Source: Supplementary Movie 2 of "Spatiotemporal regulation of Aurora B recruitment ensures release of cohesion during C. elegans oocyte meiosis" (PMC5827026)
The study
The authors ask how sister chromatid cohesion is controlled during the meiotic divisions of C. elegans oocytes, and test whether phosphorylation of the cohesin subunit REC-8 by the kinase Aurora B (AIR-2) plays a part, using mutants, immunostaining and live imaging.

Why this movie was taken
It shows one embryo of the rec-8(AIR-2A)::GFP; rec-8 deletion strain. Its only REC-8 has seven Aurora B consensus sites and three adjacent residues changed to alanine. Chromatin is marked by histone H2B::mCherry, shown in greyscale in a single panel. The embryo was dissected from its mother and filmed with a 60x lens; Z-stacks of 9-12 sections, 1 µm apart, were taken every 5 s. The description says filming covers metaphase I to the first mitotic division. No clock is printed, and it is not stated how the stacks were projected or whether every time point is kept. Scale bar 20 µm.

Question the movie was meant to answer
How does the chromatin behave during the meiotic divisions in this mutant embryo, and how is it distributed among the products?

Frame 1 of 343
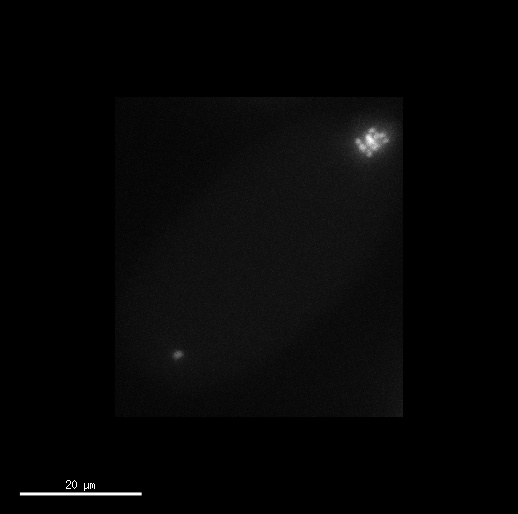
This newly fertilized C. elegans embryo is still finishing the oocyte's meiosis. H2B::mCherry marks two chromatin masses at opposite ends of the cell: the large maternal set by the cortex, presumably at the future anterior, and a small compact body that is almost certainly the sperm's condensed haploid DNA, which waits while the oocyte divides.

In wild-type oocytes, six bivalents, each a pair of homologs joined by one off-centre crossover, align on a small acentrosomal spindle. Cohesin on the short arms holds homologs together until anaphase I, while REC-8 on the long arms holds sisters until anaphase II. REC-8 leaves the short arms before metaphase I in a step that needs AIR-2 but not separase, and COH-3/4 cohesin remains there; in meiosis II, AIR-2 lies between sisters and is needed to separate them (PMC4174578). Here the only REC-8 lacks the candidate AIR-2 sites, so the test is whether homologs separate at anaphase I, sisters separate at anaphase II, and chromatin reaches both polar bodies.

At present, the maternal chromosomes are condensed and gathered into a cluster about 5 µm across, with no separated sets, consistent with metaphase I as described, or shortly before it. Some of the roughly ten lobes are probably two halves of one bivalent; overlap prevents a reliable count. Spindle microtubules and REC-8 itself are not visible.

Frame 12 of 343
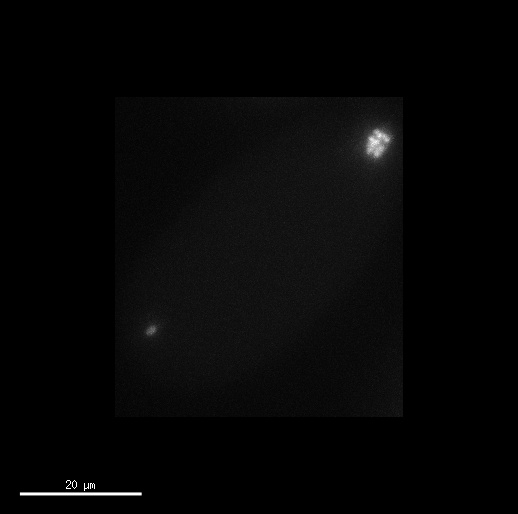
The maternal chromosomes draw together beside the cortex without yet dividing. Early in the interval the loosely spread lobes close up into a tighter group, narrowing from about 5 to 4 µm across, then stay compact and end roughly 1 µm closer to the embryo's end. In wild-type oocytes the metaphase I spindle shortens and turns end-on to the cortex before anaphase, so this is probably spindle shortening or rotation, or late alignment of bivalents. A tilt of the group would look similar in projection, and the spindle itself is unlabelled. No gap splits the cluster into two sets, so homolog separation is not yet evident, and the frames say nothing yet about the REC-8 mutation.

The sperm DNA moves about 6 µm but stays compact at the opposite end. The maternal set does not move with it, so whole-embryo drift is unlikely; the sperm DNA is probably carried by cytoplasmic streaming, which in meiotic embryos depends on kinesin-1.

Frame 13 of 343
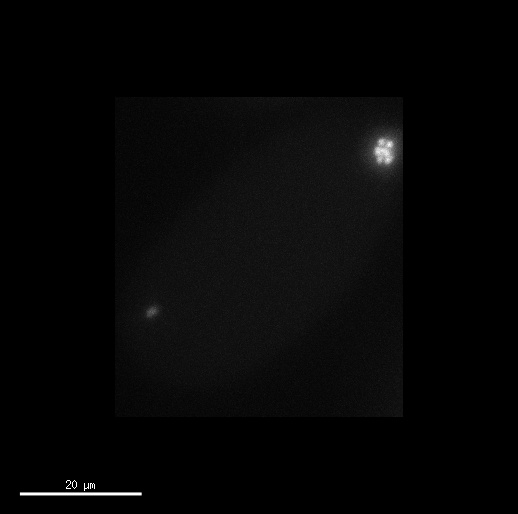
The maternal chromosomes remain one undivided group beside the cortex, so homologs have not visibly separated. Within this single frame step the group narrows from about 4 to 3 µm, and its lobes resolve roughly into pairs, still joined through the middle. Aligned bivalents seen from a new angle would look like this, with paired lobes being two homologs or two neighbouring bivalents. So abrupt a change probably reflects a tilt of the group, or a change of focus, rather than chromosomes rearranging on the spindle.

The two genomes also shift together: the maternal set by nearly 2 µm and the sperm DNA by about 3 µm, in roughly opposite directions across the embryo's long axis. The embryo's outline turns by less than 1°, so the cell has not swung within the plane of view. A roll about its long axis would leave the outline unchanged and could carry two masses at different depths in opposite directions, perhaps with streaming adding to the sperm's movement. My earlier inference that the sperm DNA was carried by streaming is therefore less secure, because I excluded drift but not a roll.

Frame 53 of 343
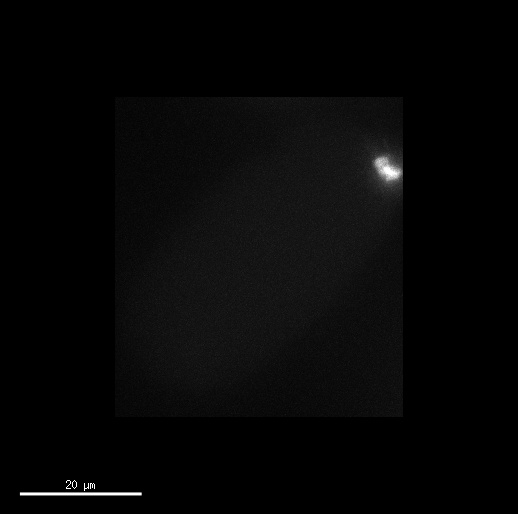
The embryo performs anaphase I: the maternal chromosomes split into two sets that stay linked by a strand of chromatin. First the paired lobes resolve into two rows, which move about 3 µm apart roughly along the embryo's long axis, presumably as spindle microtubules drive them apart, and then hold that spacing. One set lies nearer the cortex, as expected for homolog separation. Without the AIR-2 sites, then, the forces and at least partial release needed to separate bulk chromatin are still present. The strand of H2B between the sets fits homologs still tied by REC-8 that was not removed from the short arms, though entangled DNA could also bridge them. In the paper's wild-type movie no such strand shows at the same spacing, and the sets go on to more than 6 µm.

The pair swings out of line and then, within one frame step, appears as one continuous mass, with no separate polar body visible. Sets that were steady for many frames are unlikely to rejoin so suddenly, so the group has probably tilted or rolled until the sets overlap in projection.

The sperm DNA crosses its end of the embryo by about 15 µm and goes back and forth while the maternal set moves far less, restoring streaming as its likelier carrier; it repeatedly vanishes, probably beyond the imaged depth, and is out of view at the end.

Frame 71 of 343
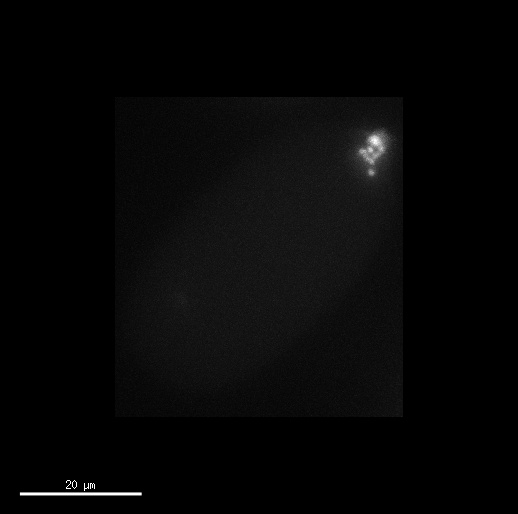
The embryo leaves anaphase I with two unlike chromatin sets, and the chromosomes of one begin to loosen individually. The continuous mass stretches and narrows until a compact body and a larger lobed set lie about 4 µm apart, joined by a thin thread. The larger set then opens into several small chromosomes, one ending nearly 2 µm beyond the rest. The compact body may be chromatin bound for the first polar body, while the scattering set may be retained chromosomes awaiting a meiosis II spindle. However, no membrane is marked, so extrusion is unproven.

A strand of H2B still connects the two, which fits homologs held by unreleased cohesin, though tangled DNA or overlap could look alike. That it is seen both before and after the group turned makes simple overlap less likely. The outlying chromosome could be a laggard, or simply one not yet gathered onto a new spindle.

The sperm DNA reappears, still compact, then fades again, supporting movement through depth rather than loss.

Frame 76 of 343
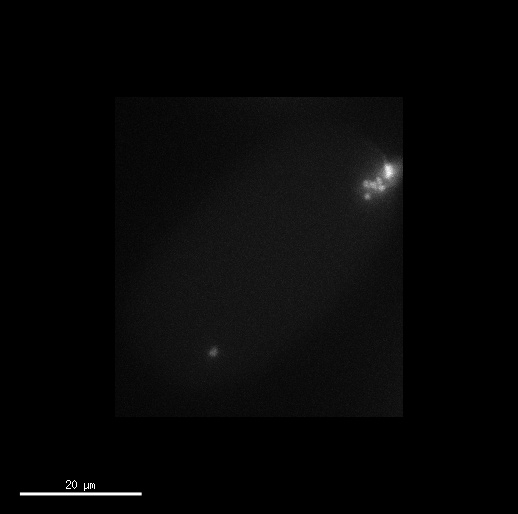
The embryo is between divisions, and most of the movement here is probably the embryo rolling about its long axis rather than chromosomes segregating. The maternal chromatin moves about 5 µm across the long axis while the sperm DNA moves about 10 µm in the same general direction, then sharpens suddenly in the last frame. The outline of the cell hardly shifts, so it has not drifted sideways. A roll would also carry the sperm DNA up through the imaged depth, although refocusing could sharpen it too, and streaming may account for its extra distance. Shared motion therefore weakens streaming as the sole carrier.

The compact body keeps its place ahead of the looser set and ends at the faint outline of the embryo, which favours a first polar body without proving extrusion. The retained set now shows about five or six small bodies. Six would fit homologs having separated into sister pairs, but overlap makes the count unsafe. Chromatin still appears to link the two sets. The outlying chromosome nears its neighbours and then stands apart again, so it has not clearly rejoined them, and no meiosis II alignment is evident.

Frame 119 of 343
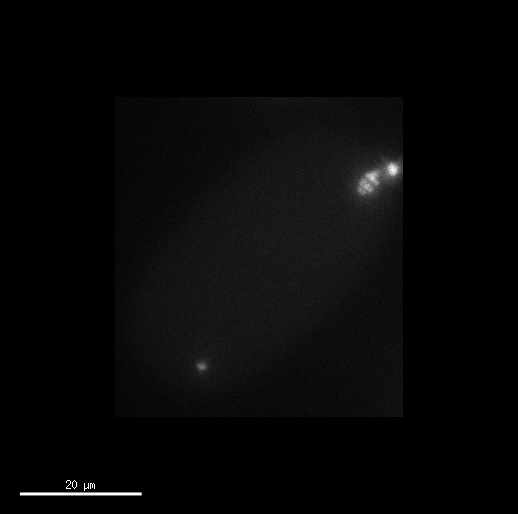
The retained chromosomes now appear to gather for meiosis II. The outlying one joins the group early, and the scattered bodies slowly pack into an array about 4-5 µm long, many of them resolving into two-lobed bars lying side by side across it. This fits sister pairs biorienting on a new metaphase II spindle. Because the array points inward from the cortex while the bars lie across it, that unlabelled spindle probably lies parallel to the cortex and has not yet rotated. Two lobes alone do not exclude homologs still joined, and overlap still prevents a secure count. Sisters have not visibly parted into two sets.

The compact body rounds up at the embryo's end, strengthening its identity as the first polar body. The nearest retained chromosome sends a tail toward it for almost the whole interval, reaching it or nearly so, long after anaphase I; in the paper's wild-type movie a clear space separates the two at this stage. The tail is gone in the last frame, but it goes in a single step in which the whole array also changes its angle. It may have been released then, or turned out of view, so a late chromosome that finally lets go and a bridge that only looks resolved are both possible. Much of the sideways drift is shared with the polar body.

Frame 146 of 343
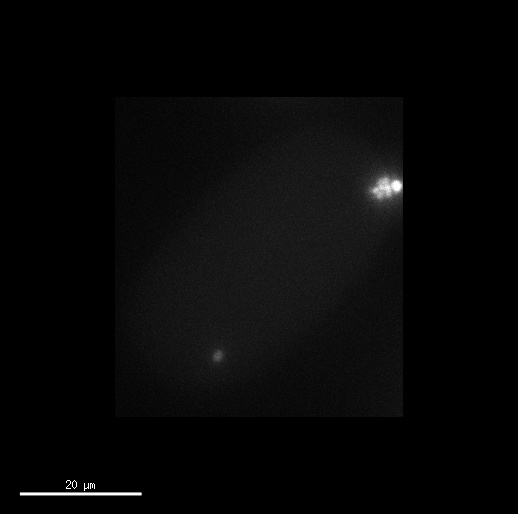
The metaphase II chromosomes first turn relative to the cortex, then draw toward it without dividing. Early on, the array swings from pointing inward to lying across the line to the first polar body, as expected if the spindle rotates end-on, which in wild-type oocytes involves dynein. It then closes from roughly 4-5 µm long into a lobed cluster about 3 µm across, and its distance from the polar body falls from about 4.5 to 2.5 µm, mostly in the first half, changing little afterwards. Spindle shortening with movement to the cortex would explain this, though microtubules are unlabelled. The polar body and sperm DNA each shift about 3 µm in roughly opposite directions across the long axis, so a turning embryo could also foreshorten the view.

No gap splits the cluster into two sets. Sister release is therefore not yet visible, and cohesion cannot be judged as failing from this pause alone. The first polar body stays separate and compact, so its chromatin has not rejoined the retained set.

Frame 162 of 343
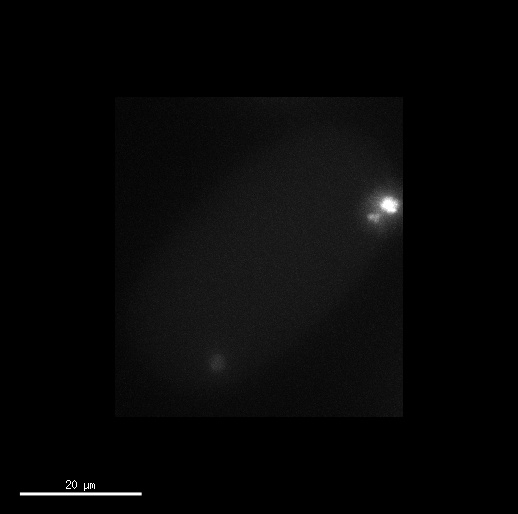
The embryo enters anaphase II: the retained chromosomes split into two sets along a line pointing to the first polar body, probably sister chromatids pulled apart by the unlabelled spindle. The metaphase cluster lengthens first, then a gap opens, and the sets move from about 2 to 3 µm apart, still linked by faint signal at first. Enough cohesion has evidently been released for bulk chromatin to separate without the AIR-2 sites, though this cannot show that every sister pair parted.

The split looks unequal. The inner set, presumably the future oocyte pronucleus, is smaller and dimmer than the outer, polar-body-bound set, with less than half its H2B signal as soon as the gap opens. In the paper's wild-type movie the two sets start nearly equal, about nine to ten. Unequal segregation of sisters is therefore the most direct reading, as if some sisters stayed together and left with the outer set. Depth, an end-on view, or glare from the neighbouring polar body could exaggerate the difference, and chromosomes cannot be counted.

In the last few frames the first polar body abruptly coincides with the outer set while the inner set barely moves, so the polar body has probably rolled over it rather than fused.

The sperm DNA becomes broader and fainter, either early decondensation, which normally follows meiosis, or defocus as before.

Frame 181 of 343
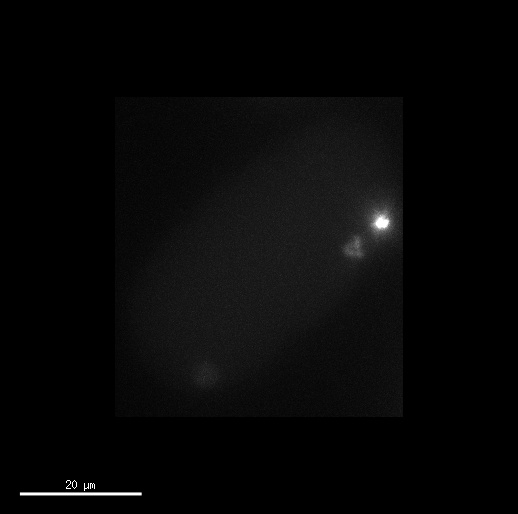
The embryo leaves meiosis II, and its maternal chromosomes begin to form a pronucleus. The inner set moves steadily away from the polar-body chromatin, from about 3 to 6 µm, while widening from about 2 to 3.5 µm into a pale, three-lobed body, as expected if its chromosomes decondense and a nuclear envelope, unlabelled here, assembles around them. The sperm DNA also broadens, from roughly 2.5 to 4 µm, and fades. Because both genomes loosen together, a shared fall in Cdk1 activity is the likely cause, and decondensation now explains the sperm's change better than defocus.

The bright chromatin at the cortex resolves into two adjoining lobes midway and then becomes one compact body again. This fits two polar bodies overlapping, although extrusion of the second is not directly shown. One lobe of the inner set points back toward them, perhaps a trailing chromosome, but no continuous bridge remains visible at the end. Decondensation and overlapping polar bodies now add to the brightness difference between inner and outer chromatin, so these frames cannot test it further. They do not undo it either, because the inner set was already the smaller one before it began to loosen.

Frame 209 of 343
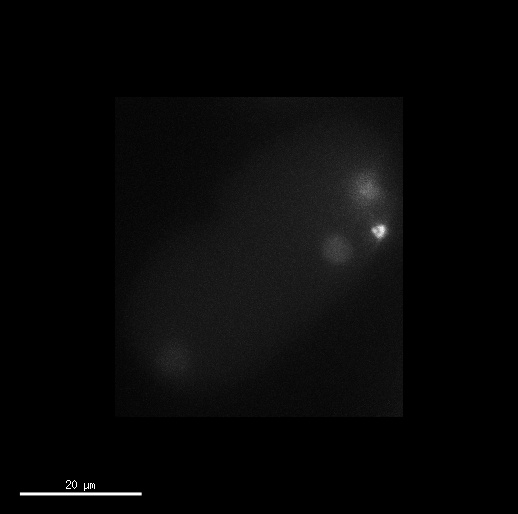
The maternal chromosomes complete the change into a pronucleus, and the embryo's surface begins to pinch around its middle. The three chromatin lobes, including the possible trailing chromosome, merge by mid-interval into one smooth, round body about 5 µm across that moves 2-3 µm inward. The rounding fits a sealed nuclear envelope importing protein and swelling as chromatin decondenses. No separate fragment remains beside it, so there is no sign of a micronucleus. The sperm DNA enlarges in parallel to about 6 µm, as expected for nuclei sharing one cytoplasm.

From about mid-interval the cell narrows at mid-length, from about 25 to 23 µm, with a clear notch on one side. This is the pseudocleavage furrow, which in wild-type embryos forms as the anterior cortex contracts and the cortex near the sperm pronucleus quietens (PMC2323969), so polarity is probably being set up here too.

Two chromatin bodies now stand clearly apart at the cortical end, strongly supporting two polar bodies. One abruptly blurs and slides away, ending nearly 8 µm from its compact partner, while the maternal pronucleus barely moves. The mobile one probably lies outside the embryo, most likely the first polar body leaving focus. Pronucleus and compact polar body now have similar total signal, but histone import into the nucleus could hide a difference in DNA, so equal shares cannot be claimed.

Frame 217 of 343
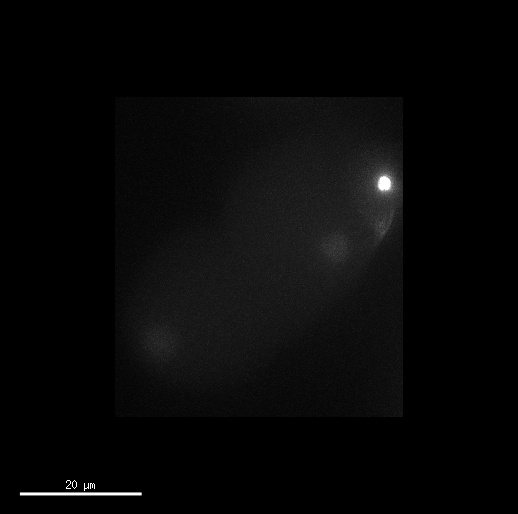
The pseudocleavage furrow persists and tightens slightly, giving the embryo a waist of about 22-23 µm between two fuller halves, while the pronuclei stay apart. In wild-type embryos this furrow marks the edge of the contracting anterior actomyosin cortex (PMC6053242); cortex and PAR proteins are unlabelled here, but the shape alone says that the cortex is active and probably polarizing.

The polar bodies change mainly in focus. Between one moment and the next, the blurred chromatin sharpens into a very bright body about 2 µm across at the embryo's edge, while its formerly compact partner fades to a faint streak along the margin. Swapping this fast and in opposite directions fits a change of depth, from a roll or refocusing, rather than one condensing as the other decondenses. The first polar body is probably the mobile one: in wild-type embryos it is held in the eggshell layers, so the embryo can turn beneath it. With focus effects this large and the bright body saturated, mean brightness here cannot reveal how much DNA each received.

The sperm pronucleus moves 3-4 µm along the opposite end, but the pronuclei remain about 32-33 µm apart, so migration toward each other is not yet evident.

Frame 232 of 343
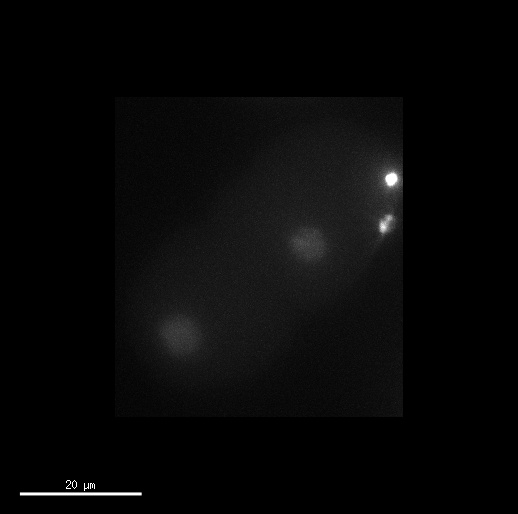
The two pronuclei have begun migrating toward each other: their separation falls from about 33 to 26 µm. The maternal pronucleus starts first and travels about 5 µm inward, while the sperm pronucleus slides along its end of the embryo before also turning inward. The polar bodies shift only about 1 µm, so rolling cannot explain this. In wild-type embryos, dynein carries the maternal pronucleus along microtubules from the sperm-derived centrosomes, helped early by cortical flow; the same probably happens here, though neither is labelled. The pseudocleavage furrow is still held, now notching both sides of the embryo, and this overlap with migration is the normal order (PMC2323969).

Both nuclei also look larger, the maternal one about 6 µm across and the sperm one nearly 7 µm, consistent with continued swelling, though better focus contributes. The maternal pronucleus ends slightly uneven in texture, possibly early chromosome condensation.

The faint chromatin at the margin sharpens into a two-lobed body beside the bright one, confirming that its earlier fading was defocus. Two polar-body masses and one maternal pronucleus therefore persist, with no chromatin seen trailing between them.

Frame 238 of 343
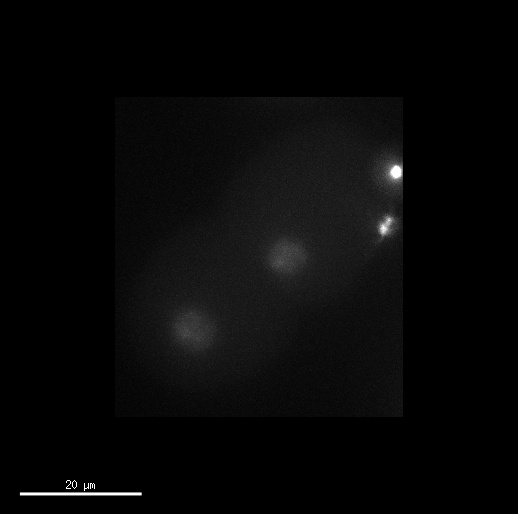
The pronuclei keep converging, and the maternal one covers more of the distance. Their separation falls from about 26 to 19.5 µm. Roughly 4 µm of this is maternal travel, mostly in the second half, and about 2.5 µm is net inward movement by the sperm pronucleus, which also jitters by 1-2 µm along the way. In wild-type embryos dynein draws the maternal pronucleus faster as it comes within reach of denser microtubules around the sperm centrosomes, so its late acceleration fits capture by that aster, though microtubules are unlabelled.

The maternal pronucleus grows slightly, to about 6.5 µm, and both nuclei look mildly mottled. Chromosomes may be starting to condense for mitosis, but the texture barely exceeds noise.

The two-lobed polar body stays in place while the bright one moves more than 1 µm away from it, supporting separate attachments: the bright one probably in the eggshell, the other against the embryo. No chromatin trails behind the maternal pronucleus.

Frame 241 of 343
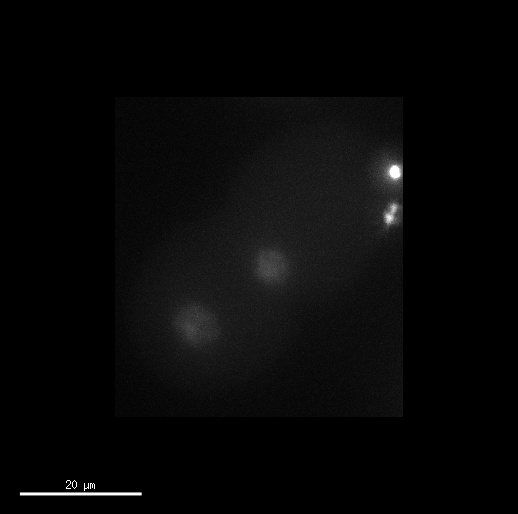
The maternal pronucleus keeps up its fast run toward the sperm pronucleus, which fits continued dynein-driven transport after capture by the sperm asters, though neither is labelled. The maternal nucleus covers about 3 µm in three roughly similar steps, about as fast as the late part of the previous interval. The sperm pronucleus goes back and forth by 1-2 µm with a net shift of only about 1 µm. Their separation falls from about 19.5 to 15.5 µm, so they have not met. The maternal nucleus looks slightly narrower, perhaps deformed in transit or less in focus, and neither nucleus shows clear chromosome condensation.

The two-lobed polar body now shifts about 2 µm toward the bright one, which barely moves. This reverses which body moves and supports separate attachments. The two-lobed body, probably on the embryo's surface, may be carried by anterior-directed cortical flow or by a small roll inside the eggshell. The maternal pronucleus moves the opposite way and no chromatin joins them, so no lasting bridge is evident.

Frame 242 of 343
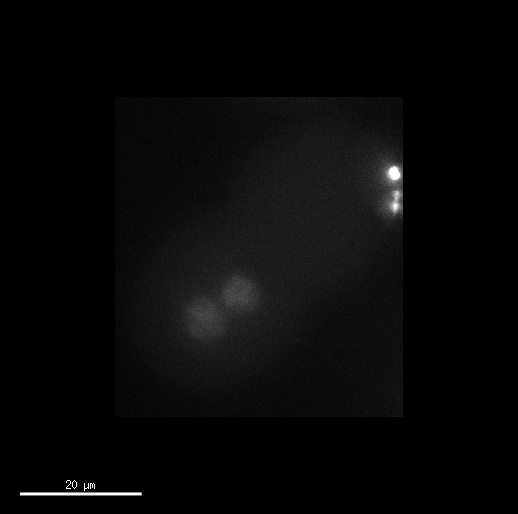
The pronuclei have now essentially met, in the half of the embryo nearer the sperm's end, as in wild-type embryos. The maternal pronucleus jumps nearly 7 µm while the sperm pronucleus moves less than 2 µm toward it, so their centres close from about 15.5 to 7 µm and their edges nearly touch. Wild-type meeting works this way: dynein hauls the maternal nucleus along microtubules toward the sperm centrosomes.

The jump is about six times the earlier step. If frames were still 5 s apart, it would mean more than 1 µm/s, too fast for typical pronuclear migration, so time points were probably omitted here. The pseudocleavage furrow is still present as the nuclei meet.

The two-lobed polar body shifts another 2 µm or so toward the bright one, which hardly moves, again supporting separate attachments. The maternal pronucleus reaches its partner as one rounded body with no visible trailing chromatin. Both nuclei stay diffuse, without clear condensation, and overlap in depth means actual membrane contact is unproven.

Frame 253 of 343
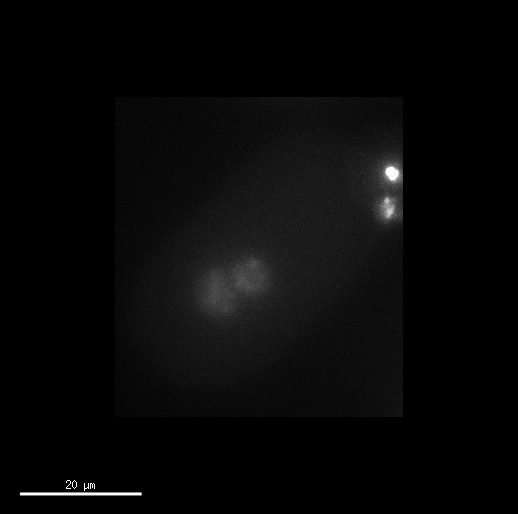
The joined pronuclei now appear to be centring as a pair, and the pseudocleavage furrow relaxes. The waist fades over the first several frames and the embryo is a smooth ellipse again by mid-interval, the order known in wild-type embryos, where the furrow relaxes as the pronuclei meet (PMC2323969). At first the nuclei stay nearly in place and press closer, their centres closing from about 7 to 6 µm as the boundary between them becomes harder to see. In the later part, both move toward the middle of the embryo, the sperm pronucleus by nearly 5 µm and the maternal one by about 3 µm. In wild-type embryos, dynein pulling on the sperm-derived asters centres the pronuclei and turns the pair so the spindle can lie along the long axis. The pair swings by 20-25° but then partly swings back, so lasting rotation is not established.

Both nuclei look patchier, possibly from early chromosome condensation, although no distinct chromosomes resolve.

The two-lobed polar body moves about 2 µm away from the nearly stationary bright one, reversing its earlier shift. Back-and-forth movement of the embryo inside its eggshell explains this better than the steady cortical flow I suggested. No maternal chromatin visibly trails behind the pair.

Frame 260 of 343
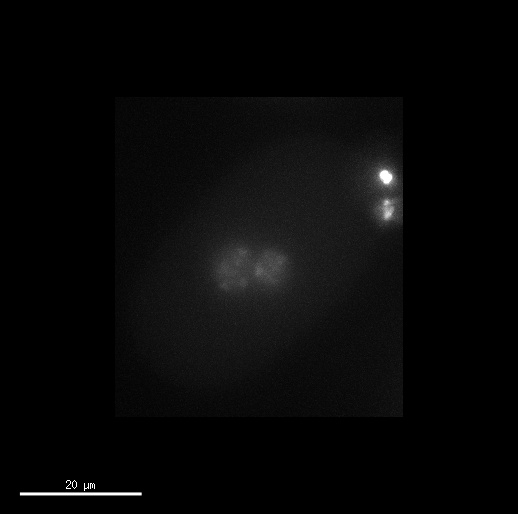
The joined pronuclei reach roughly the middle of the embryo and turn as a pair, probably because dynein is pulling on the unlabelled sperm-derived asters. The sperm pronucleus moves nearly 5 µm and the maternal one about 3.5 µm, mostly in the first half, while their centres stay about 6 µm apart. The line joining them swings by about 20°, unevenly and mainly early on, away from the embryo's long axis. That is the expected direction: in wild-type embryos the centrosomes sit at the boundary between the pronuclei, so this turn brings the future spindle toward the long axis. Lasting rotation is now better supported, though incomplete.

Both nuclei develop more distinct bright patches, most clearly in the sperm nucleus, which fits chromosomes condensing in prophase, although sharper focus could contribute. A darker boundary still divides them, so the genomes have not mixed.

The two-lobed polar body hardly moves, which argues against whole-embryo drift, while the bright one shifts only about 1 µm.

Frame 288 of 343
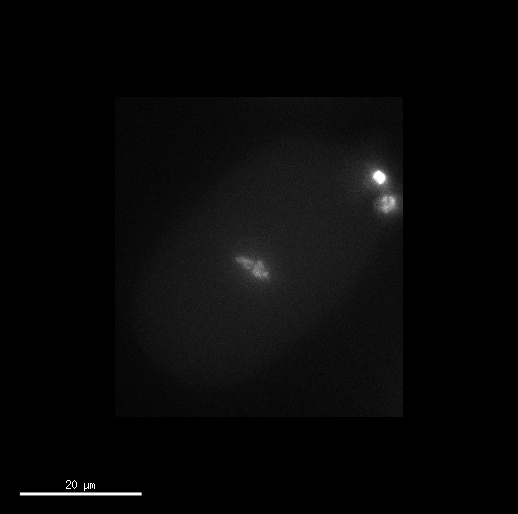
The embryo enters its first mitosis, and its two parental genomes come together toward one plate. The pronuclei first finish turning, the line joining them swinging roughly 30° further until it lies nearly across the embryo's long axis; this settles the incomplete rotation noted earlier. Their chromatin then condenses from mottled nuclei into distinct clumps, while the surrounding nuclear haze fades. That suggests loss of the nuclear envelopes, which in wild-type embryos requires Cdk1 and PLK-1, though no envelope is marked.

The maternal and sperm chromosomes stay in separate groups at first, become two narrow bars meeting at an angle, then join in a slightly bent, still clumpy band about 6.5 µm long, so this is late prometaphase. The unlabelled spindle therefore probably lies along the long axis. A maternal strand briefly reaches toward the sperm set before joining the band, most likely a congressing chromosome. No chromosome is obviously left out. While apart, the maternal group gives no less H2B signal than the sperm's, which does not support a large maternal loss, although the two lie at different depths and ploidy cannot be counted. Anaphase has not begun.

The two-lobed polar body becomes a rounder group of clumps, through turning, refocusing or chromatin rearrangement.

